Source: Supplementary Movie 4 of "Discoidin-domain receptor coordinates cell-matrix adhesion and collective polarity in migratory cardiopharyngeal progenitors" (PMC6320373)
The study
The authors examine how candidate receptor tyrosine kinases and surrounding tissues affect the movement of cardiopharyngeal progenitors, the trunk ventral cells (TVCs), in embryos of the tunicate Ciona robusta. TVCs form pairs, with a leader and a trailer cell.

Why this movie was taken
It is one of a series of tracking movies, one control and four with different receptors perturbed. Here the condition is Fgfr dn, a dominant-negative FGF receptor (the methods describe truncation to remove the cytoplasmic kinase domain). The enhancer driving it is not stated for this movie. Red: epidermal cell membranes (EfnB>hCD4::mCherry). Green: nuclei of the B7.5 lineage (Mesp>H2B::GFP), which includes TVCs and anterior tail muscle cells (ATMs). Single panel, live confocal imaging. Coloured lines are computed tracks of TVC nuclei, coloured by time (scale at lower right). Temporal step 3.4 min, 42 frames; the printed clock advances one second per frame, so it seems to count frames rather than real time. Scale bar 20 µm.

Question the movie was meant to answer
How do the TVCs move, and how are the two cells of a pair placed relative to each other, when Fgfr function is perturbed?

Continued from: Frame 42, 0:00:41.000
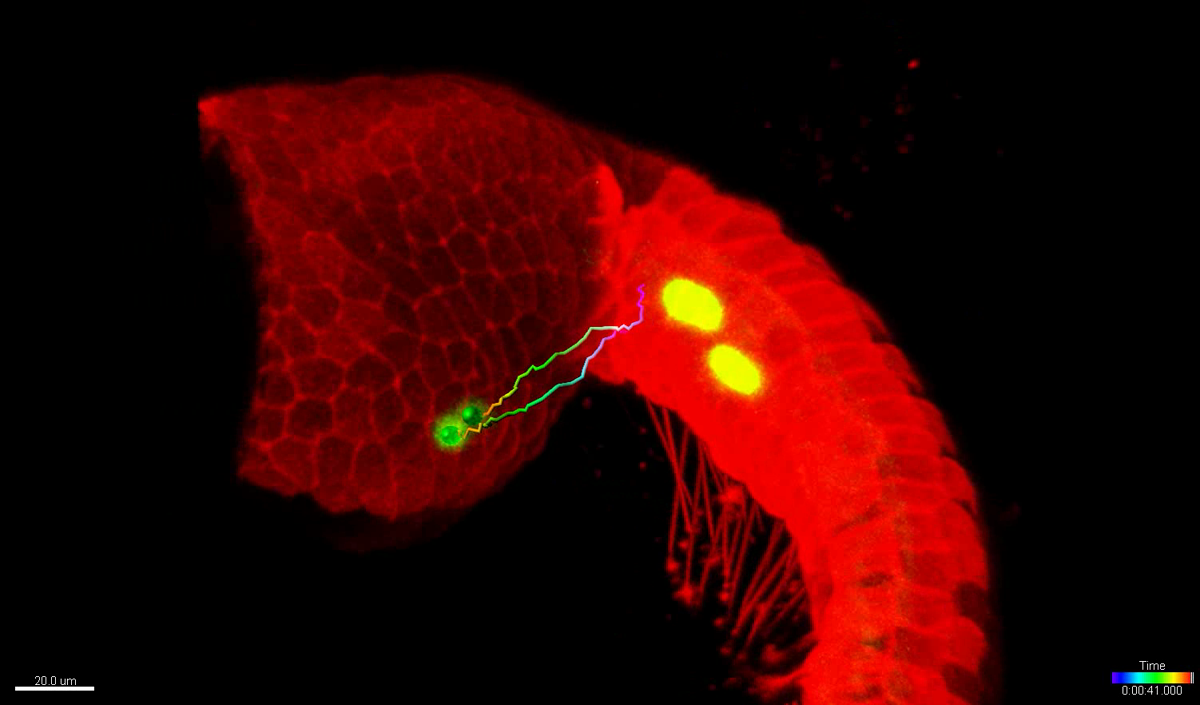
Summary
H2B::GFP follows a TVC pair from the trunk-tail boundary into the ventral trunk, while its presumed ATM sisters stay at the tail base. In normal embryos, FGF/MAPK signalling helps set TVC fate, and the cells migrate as a polarised pair between epidermis and endoderm. At 3.4 min per frame, the movie covers about 140 min.

The trailer first closes from 13 to 9 µm (0–20 min), before the leader sets off (20–41 min). Both enter the trunk by about 61 min; on the way the trailer lags and the gap peaks near 17.5 µm (51–58 min). The trailer then catches up on a parallel, more dorsal path (61–82 min). After uneven advances and slowing, the pair tightens to 7–8 µm and stalls by 139 min. Each nucleus is displaced roughly 50–55 µm, including some embryo movement. Meanwhile the epidermis probably divides and then rearranges as the tail elongates and bends, so the TVCs migrate beside tissues that are themselves changing shape.

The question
The movie answers this for one embryo. In this Fgfr dn embryo the TVCs move directionally, ventrally and forward, at uneven speed (clocks 0, 12, 24, 33 and 41). The same cell leads throughout. The trailer travels obliquely behind and dorsal to it, on a separate path from about clock 15 to 33, before lining up more closely behind it by clocks 39–41. The nuclei never become side-by-side: once the pair is moving, the line joining them stays within about 30° of its heading.

Fgfr dn therefore did not abolish migration or leader-trailer order here. This fits other work in which dominant-negative FGFR made late, from a TVC-specific Foxf enhancer, did not prevent TVC migration, whereas making it earlier in the lineage blocks TVC induction [PMC5809146]. The series' control pair also keeps its order, but its gap peaks at only about 13 µm and its axis stays within about 15° of its path once moving, with a net displacement of about 37 µm in about 126 min. The present pair is thus not slower, but more widely and obliquely spaced mid-route. One embryo per condition, in projection and at slightly different stages, cannot show whether that is an effect. The unstated driver leaves open which cells were perturbed, and nuclei show neither contact nor protrusions.

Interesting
First, the trailer repeatedly lags and then catches up. The gap peaks at clocks 15–17, and the leader steps first near clock 27. This could reflect mechanical or signalling coupling, or simply a shared substrate. Confidence is high for the changing gap and low for coupling. Membrane labelling and laser ablation of one cell, in control and Fgfr dn embryos, would test it.

Second, ventral tail epidermis bears long CD4::mCherry processes with knobbed tips, emerging near clocks 24–25 and reaching almost 30 µm from the tail by 41. Similar processes occur in the control embryo and, from the ventral trunk, in the Vegfr dn one, so they do not depend on Fgfr dn. They could be epidermal extensions into the tunic, or membrane tethers drawn out, perhaps as the tunic expands. Their presence is certain, their nature is not. Actin and tunic labelling, unelectroporated embryos and electron microscopy could separate these from an overexpression artefact.

Third, the presumed ATM nuclei brighten and elongate: the dorsal one is near display saturation by about clock 15, the ventral one by about 35, while TVC nuclei stay smaller and dimmer, though the leader's brightens again at the end. ATMs in the control embryo do the same, so this is probably normal muscle differentiation with reporter accumulation, though depth, saturation and overlapping mCherry may contribute. Confidence is moderate; muscle markers and calibrated single-channel imaging would test it.

